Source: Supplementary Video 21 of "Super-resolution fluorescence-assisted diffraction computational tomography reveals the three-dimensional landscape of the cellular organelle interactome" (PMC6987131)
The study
The authors build a microscope that combines label-free optical diffraction tomography (ODT), which maps refractive index in 3D, with super-resolution fluorescence imaging, and use it to follow organelles in live cells, mainly COS-7.

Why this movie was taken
It belongs to a set on how organelles meet mitochondria. It is a small region of a live cell, very probably an untreated COS-7 cell, shown as a single ODT panel with no fluorescent label. Grey level is the refractive index difference (Δn, -0.013 black to 0.027 white): denser material is brighter, material less dense than the cytosol is darker. In this paper worm-like, bent grey segments are mitochondria, and round black vesicles are called dark-vacuole bodies (DBs). The text cites this video together with Video 22; that this one is the DB and mitochondrion example is inferred from order and appearance. The clock reads min:s, 00:00 to 02:50, about 5 s per frame. Scale bar 1 µm.

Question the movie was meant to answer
How do DBs and mitochondria behave relative to each other over time, and do they come into contact, and if so for how long?

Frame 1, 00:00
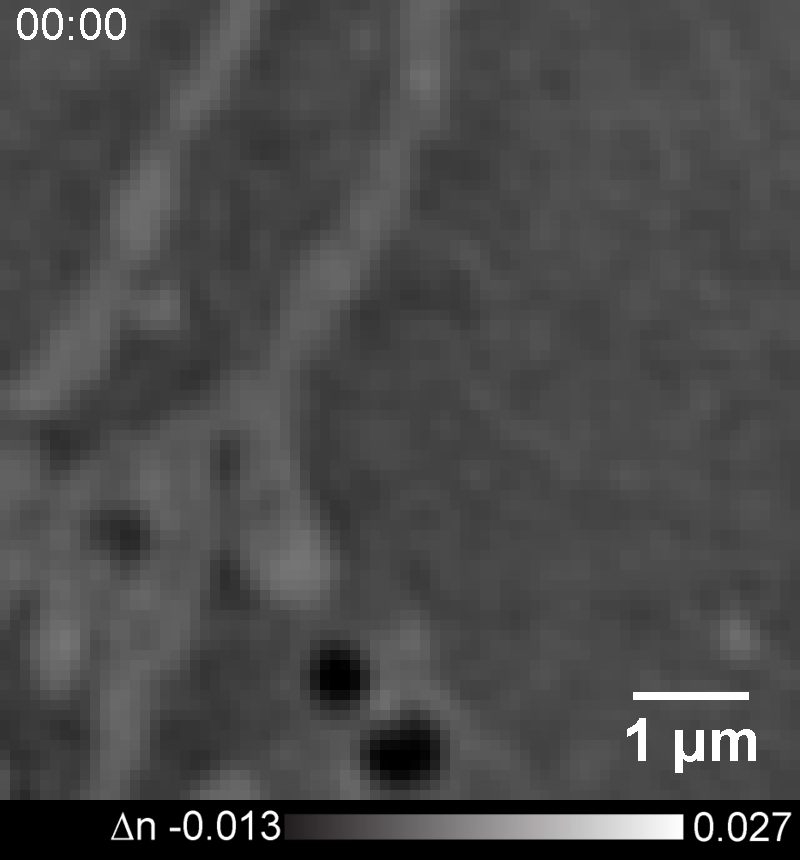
Two kinds of organelle share this patch of cytoplasm: mitochondria, whose protein-rich matrix and packed inner membranes make them optically denser than cytosol, and dark-vacuole bodies (DBs), whose lumen is less dense than cytosol and so is probably watery. In mammalian cells, mitochondria are moved and stretched along microtubules by kinesin and dynein, and vesicles use the same tracks, so the two meet often. Some meetings are chance collisions. Others are held by protein tethers, as known for mitochondria with endosomes and lysosomes, and can serve lipid or ion exchange or mark fission sites. The movie asks whether DBs and mitochondria meet, and for how long they stay together.

At the start, two long mitochondria run roughly parallel, probably along microtubules, and others crowd together beside their lower ends. One long mitochondrion ends in a swollen, denser tip. Just beyond it lie two round DBs, about 0.5 and 0.7 µm across, close to each other but separated from the tip by a few tenths of a micrometre of cytosol, so contact there is not yet evident. A fainter dark spot sits among the crowded mitochondria, perhaps a DB partly out of focus or simply a pocket of cytosol. Real tethering gaps, typically tens of nanometres, are too small to resolve here, so lasting proximity and shared movement will be the evidence.

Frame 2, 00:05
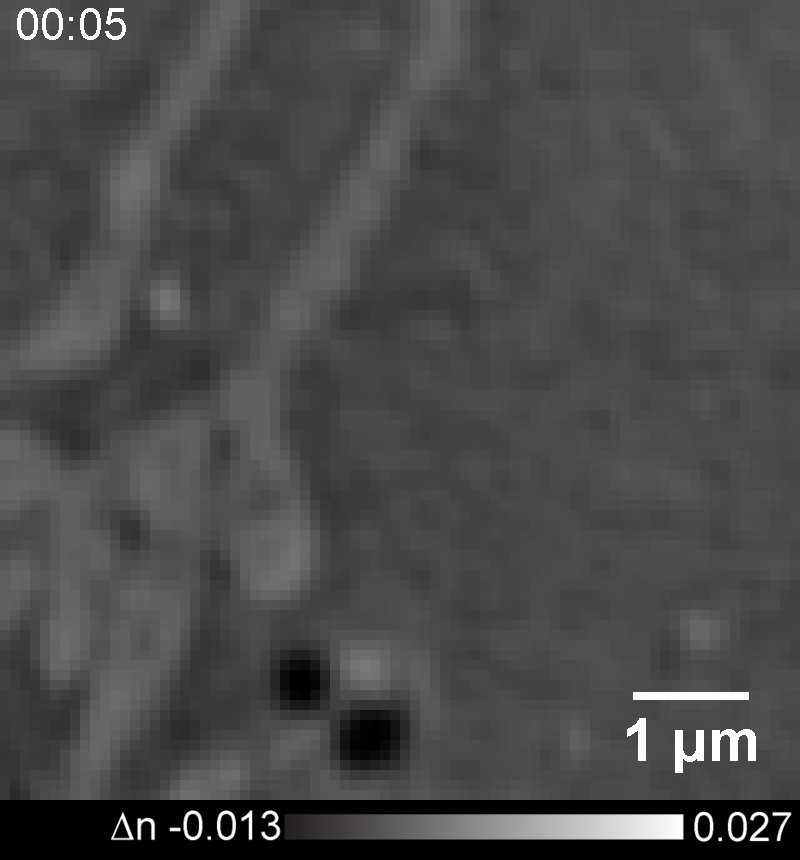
The two DBs and the mitochondrial tip all shift the same way, but they do not meet. Each DB travels about 0.3 µm toward the crowded mitochondria and the tip swings about half as far, leaving a similar strip of cytosol between tip and nearer DB. Shared direction could suggest tethering, but a dense granule some 3 µm away moves as far and in the same direction as the DBs, so local cytoplasmic flow or slight drift is a simpler explanation. Drift of the whole field cannot account for everything, because the upper part of the same mitochondrion bends the opposite way and the dark spot among the crowded mitochondria barely moves. The net rate, about 0.06 µm/s, is well below typical motor-driven runs, though brief runs could be missed between frames.

The DBs draw slightly closer to each other, and a dense granule now sits compactly beside both. The other long mitochondrion moves away from a small dense body at its flank, revealing that body as probably a separate granule.

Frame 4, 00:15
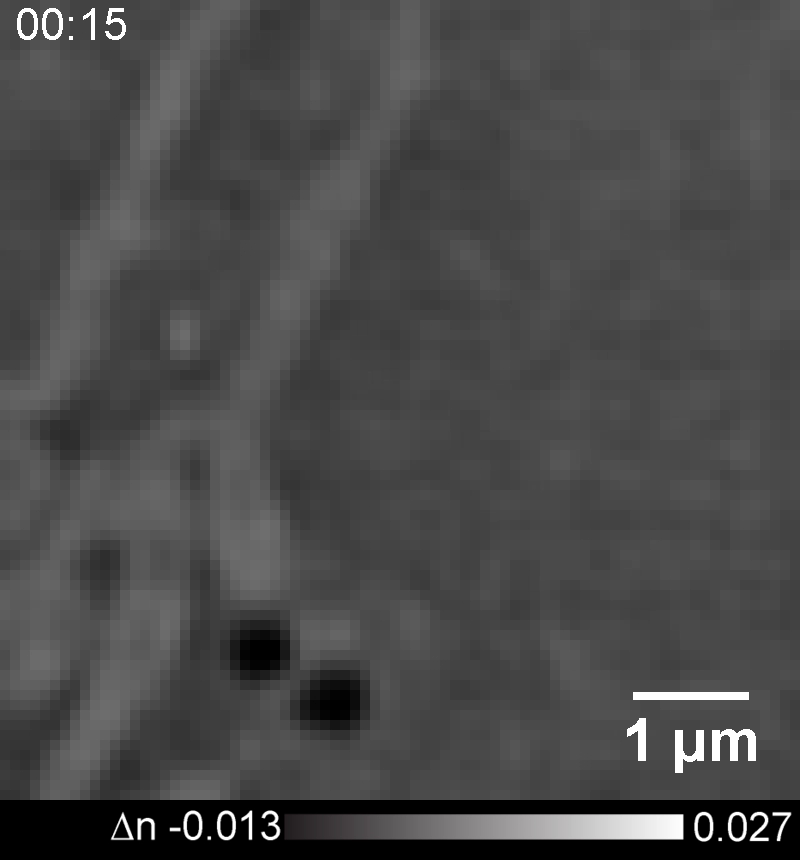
The nearer DB closes in on the mitochondrial tip and then keeps pace with it, the first sign of a possible contact. In the first 5 s it moves about 0.35 µm toward a nearly stationary tip, roughly halving the gap. In the next 5 s DB and tip shift sideways together by 0.15 to 0.2 µm, so the gap, now near the resolution limit, stays narrow. Tethers could link them, but a shared microtubule or a moving patch of cytoskeleton would look the same, and 5 s is too short to decide.

The two DBs stay about 0.8 µm apart, centre to centre, travelling as a pair. Drift now explains less, because the dark spot among the crowded mitochondria moves the other way along the line of the long mitochondria. That spot also widens and becomes irregular, favouring a cytosolic pocket over a DB.

Both long mitochondria straighten and shift sideways, probably as motor pulling or tension on them changes. The granule beside the DBs fades, perhaps leaving focus.

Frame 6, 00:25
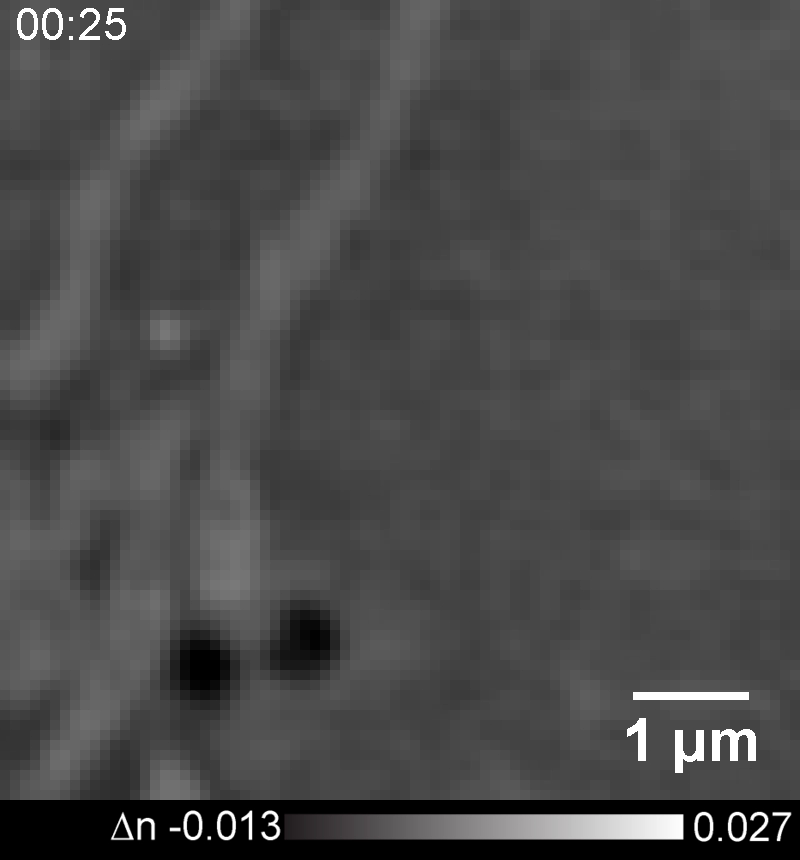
The nearer DB slides off the mitochondrial tip and comes up against the flank of the neighbouring mitochondrion, so any hold between DB and tip is loose or brief. In the first 5 s it moves about 0.3 µm sideways while the tip hardly moves. The gap to the flank, about 0.4 µm at the start, becomes too narrow to resolve and stays so at 00:25. In the second 5 s the tip swings about 0.25 µm the same way, leaving this DB close to both mitochondria.

The DBs are not firmly joined as a pair, as the last note implied. They first shift together, then the farther DB moves about 0.5 µm toward the tip's other side while its partner goes elsewhere, widening their spacing to about 0.9 µm. Drift cannot explain this divergence; a short motor-driven step or random motion could. The farther DB also looks lopsided, perhaps deformed, blurred by movement or overlapping a smaller vesicle.

The dark spot narrows to a slit between mitochondria, further favouring a cytosolic pocket.

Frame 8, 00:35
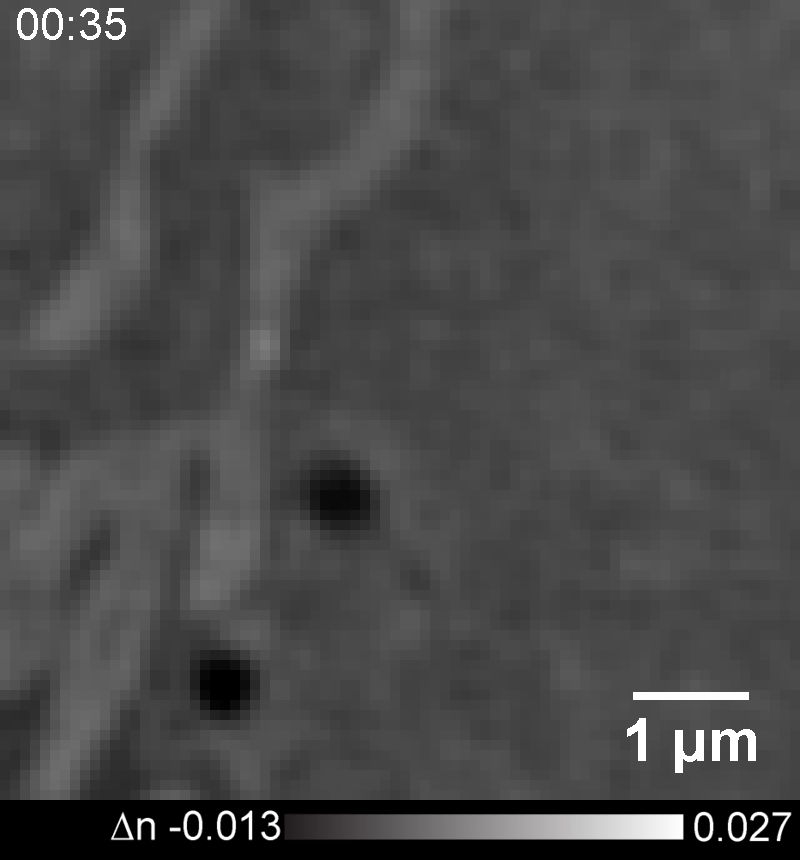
The farther DB now makes a directed run, probably motor-driven along a microtubule that follows the long mitochondrion. It covers about 0.7 µm and then 0.6 µm in successive 5 s steps, passing the swollen tip and running up beside the mitochondrion. A gap of about 0.4 µm remains, so shared tracks explain their alignment better than tethering. Its partner moves only about 0.3 µm, and their spacing doubles to nearly 2 µm. The runner is round again by 00:30, making its earlier lopsidedness more likely motion blur or overlap than lasting deformation.

The nearer DB leaves the neighbouring mitochondrion's flank, and a gap of about 0.4 µm is open by 00:35. Their close approach therefore lasted seconds, favouring a collision or weak hold.

Probably the same dense granule crosses to the long mitochondrion by 00:30. The mitochondrion kinks above it and stays thin below it, perhaps through pulling or local constriction, but remains continuous at 00:35, so fission is not evident. Beside the tip, another mitochondrion arches against this one; overlap or fusion could explain the join.

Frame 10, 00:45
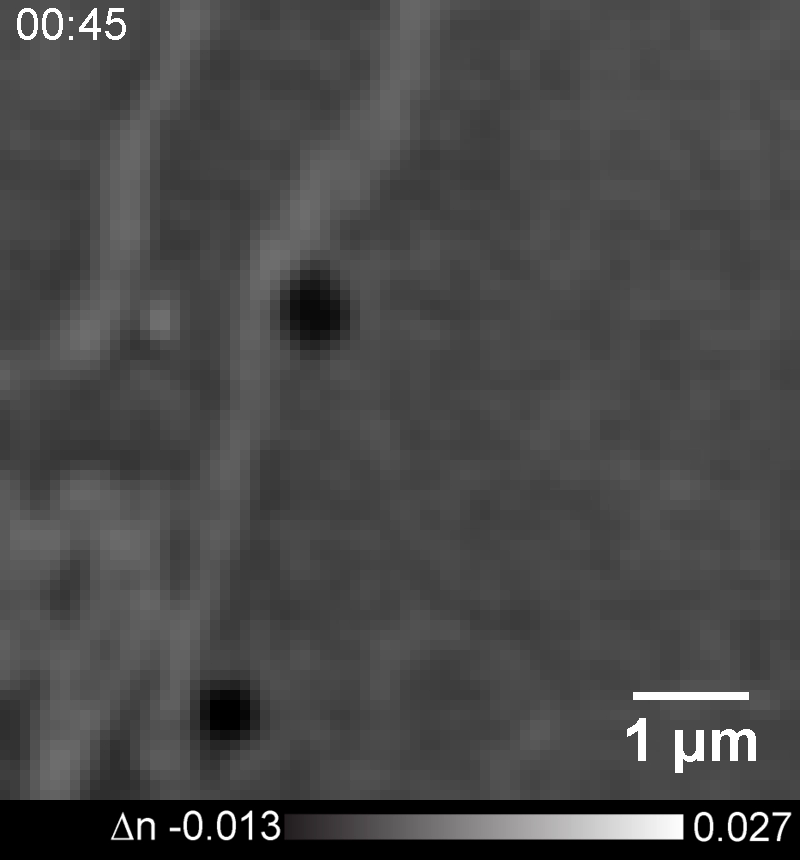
The farther DB closes on the long mitochondrion and then travels along its flank, so it can stay close without being fixed to one spot. It moves about 0.45 µm by 00:40, when the gap becomes too narrow to resolve, then about 1.2 µm in the next 5 s and is still beside the flank. That faster step, about 0.24 µm/s, fits motor transport on a microtubule shared with the mitochondrion; a sliding or repeatedly re-forming tether is possible.

The mitochondrion's kink largely straightens and its swollen end becomes a thin process reaching beside the other DB. Its matrix has probably redistributed as motors pulled the tip out. That DB moves about 0.3 µm away, then nearly stops, so this proximity comes mainly from the mitochondrion.

The dense granule leaves the mitochondrion, which stays continuous, so there is still no sign of fission. By 00:45 the arched neighbour has separated, making the earlier join more likely overlap or brief contact than fusion.

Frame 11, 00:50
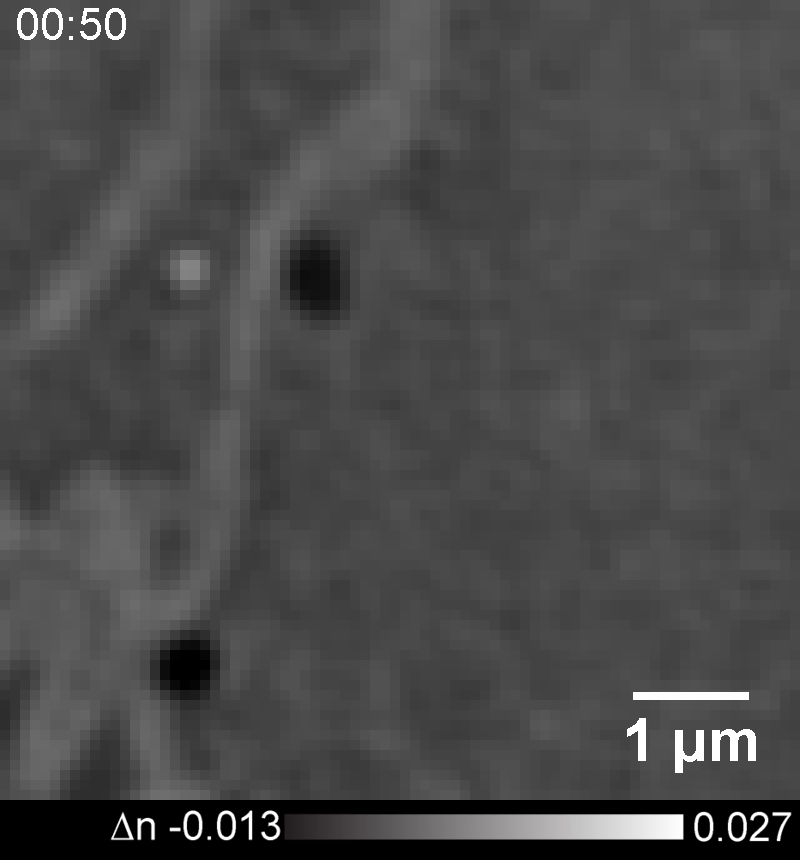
Both DBs stay close to mitochondria, but in different ways. The upper DB's run nearly ends: it moves only about 0.3 µm along the long mitochondrion, roughly a quarter of its previous step, and keeps a gap near the resolution limit. This closeness has now lasted about 10 s, and the mitochondrion's bend shifts the same way as the DB. A tether, a shared microtubule or local cytoskeletal movement could each explain that.

The lower DB moves about 0.55 µm into the place the thin mitochondrial process had occupied, while the process bends sharply above it toward the crowded mitochondria. The DB may have pushed the process aside, or the process may have moved independently. Its tip is now hard to trace, and its apparent join to the crowd could be overlap, contact or fusion.

The granule and the DBs share a direction, but the cytosolic slit beside the crowd moves little, arguing against whole-field drift. The other long mitochondrion loses its bend, perhaps through changing tension.

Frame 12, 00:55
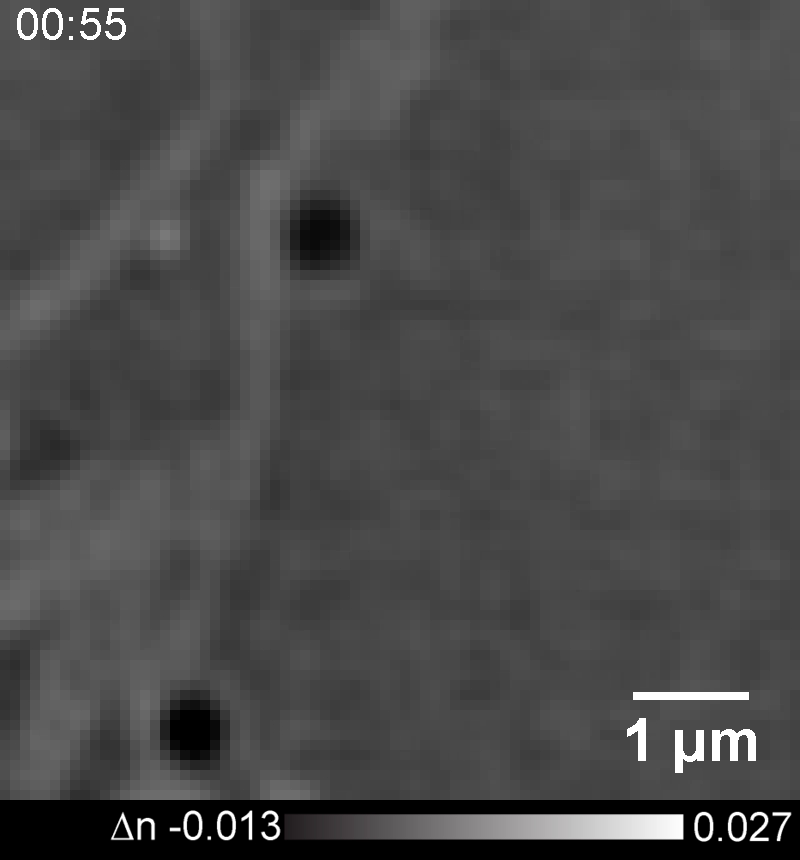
The two DBs move in opposite directions, the upper one along the long mitochondrion and the lower one the other way, so whole-field drift cannot explain both, yet each stays close to a mitochondrion. The upper DB advances about 0.4 µm and now sits in the angle of a sharp new kink in the long mitochondrion. Their gap has been unresolved or close to the limit for about 15 s, the longest association so far. The DB may be tugging or pressing on the tubule, or tension along the mitochondrion may have bent it independently. The kink looks narrow but still joined, so fission is not evident.

The lower DB moves about 0.5 µm away, and the thin mitochondrial process straightens after it, ending close above it. This weakens the idea that the DB pushed the process aside; a tether pulling it or a shared track fits better. The DB also lies against another mitochondrion's flank.

The granule reaches the other long mitochondrion, which bends again, so its straightening was temporary.

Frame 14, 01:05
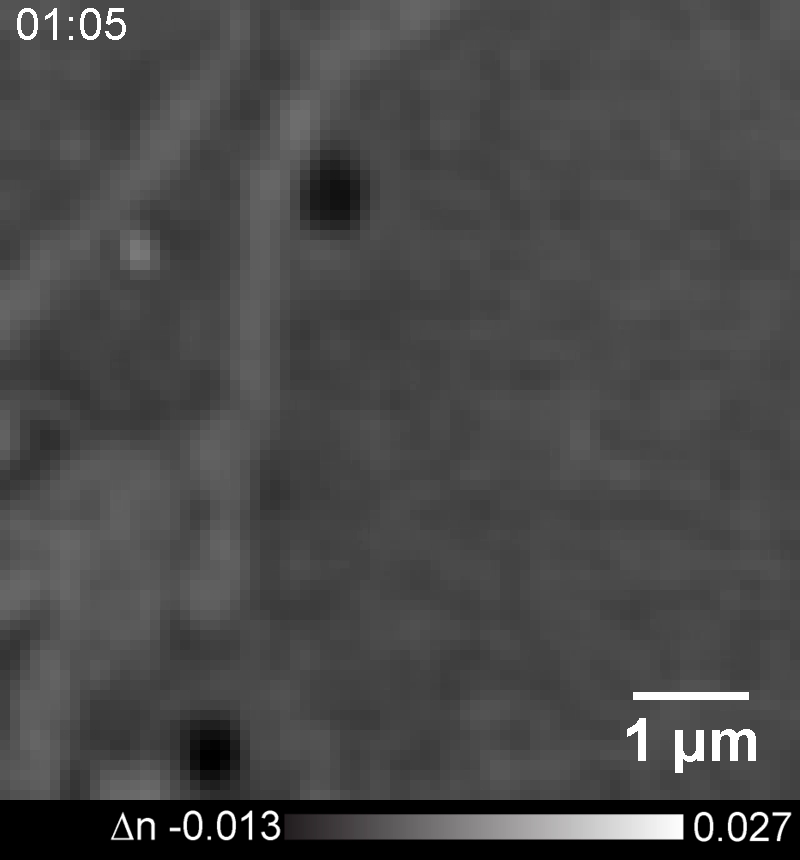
The lower DB breaks its association with the thin mitochondrial process, while the upper DB keeps its own. By 01:00 the lower DB has moved back about 0.3 µm, against the end of the process. In the next 5 s it moves away by about 0.5 µm, but the process does not follow: its end is blunt and thicker, with about 0.8 µm of cytosol now separating them. The tether suggested in the last note therefore looks weak or short-lived at best; reversing motion on a shared track, or random motion, fits better. The process may have recoiled as tension fell. Its end now stands apart from the crowded mitochondria, so the earlier apparent join was probably overlap or brief contact.

The upper DB creeps along the long mitochondrion in two steps of 0.2 to 0.25 µm. Their gap has stayed close to the resolution limit for about 25 s, strengthening the case for sustained association, though a shared microtubule remains possible. The kink softens, then reappears as a sideways offset, but the mitochondrion still looks continuous, so fission is not evident.

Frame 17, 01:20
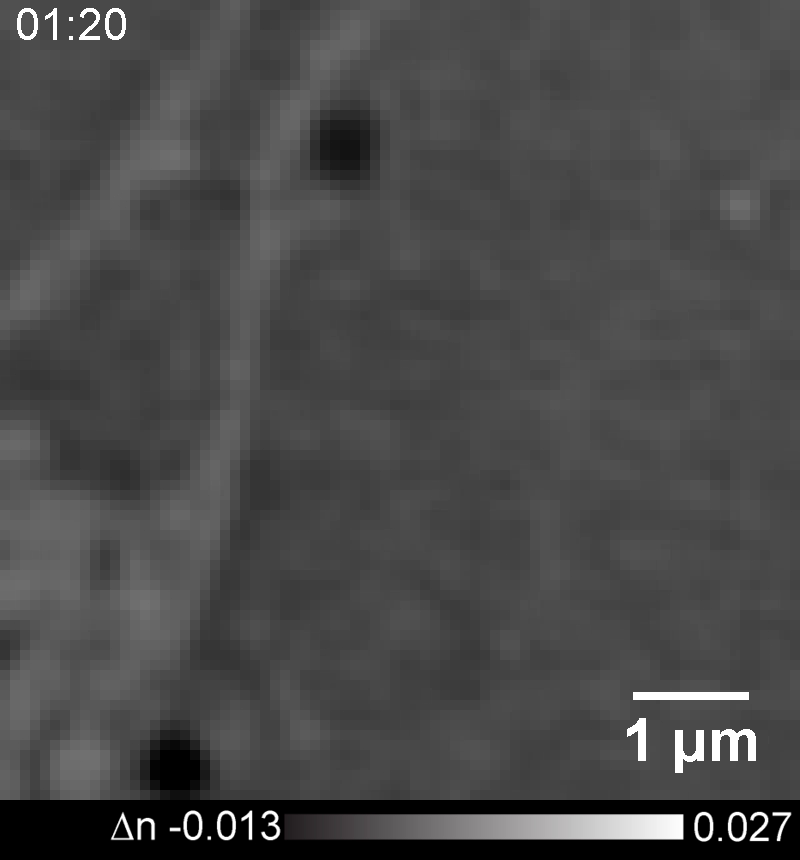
The lower DB meets the thin mitochondrial process again, so the separation in the last note was real but temporary. By 01:10 the DB has backed about 0.35 µm farther off, while the process lies against the crowded mitochondria. By 01:15 the DB has come partway back and the process has stretched out to it, reaching roughly 0.8 µm beyond its 01:05 end, with no resolvable gap. By 01:20 DB, process and a round dense neighbour all shift the same way, so local cytoplasmic movement may carry them; the process's end again blends into the crowd. Repeated parting and meeting fits a shared track or confined collisions better than a stable tether.

The upper DB pauses, then creeps about 0.45 µm along the long mitochondrion, staying near its flank for about 40 s now. The mitochondrion's kink softens, sharpens and relaxes again without a visible break. A faint spur below this DB at 01:20 could be a mitochondrial side branch or a diffraction fringe.

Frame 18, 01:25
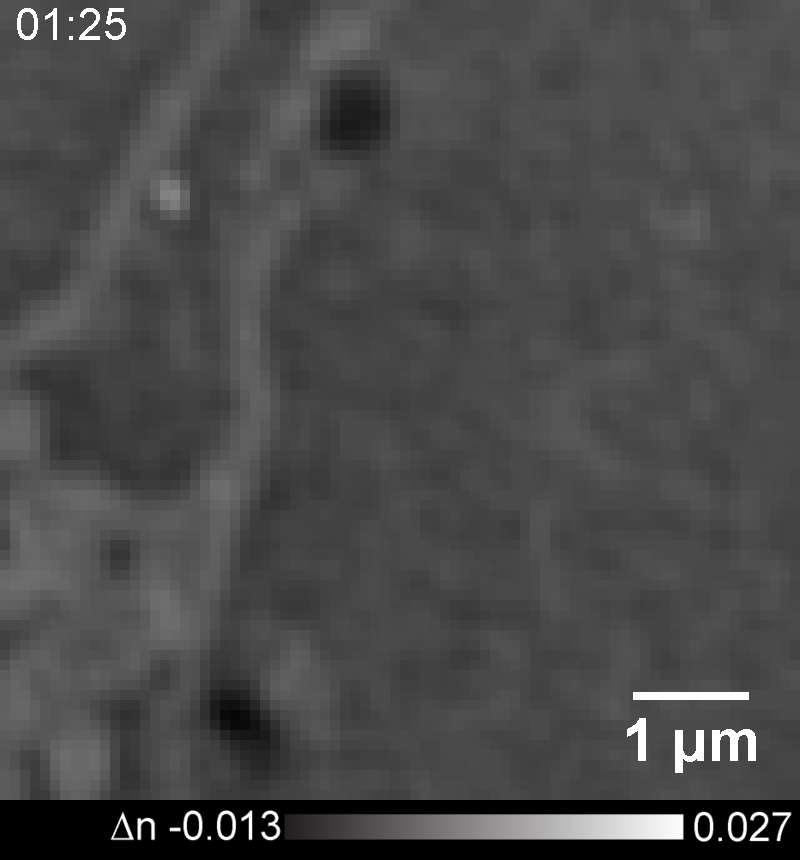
The long mitochondrion shows its first visible gap, so fission becomes possible here. Its upper part fades about 0.6 µm below the upper DB, while its lower part begins about 0.4 µm to the side and points toward that DB. The two ends have not clearly drawn apart, and a sharp bend out of focus could look the same. In other cells lysosome contacts can mark fission sites, but this DB sits away from the gap. It has moved another 0.3 µm and has stayed near the upper part's flank for about 45 s.

The lower DB moves about 0.7 µm sideways, and the end of the mitochondrial process shifts the same way by less, remaining against it. The round dense neighbour stays put, which weakens the last note's idea that local cytoplasmic movement carries all three. A weak tether or shared track fits better. The DB looks elongated, perhaps squeezed between mitochondria or blurred by movement.

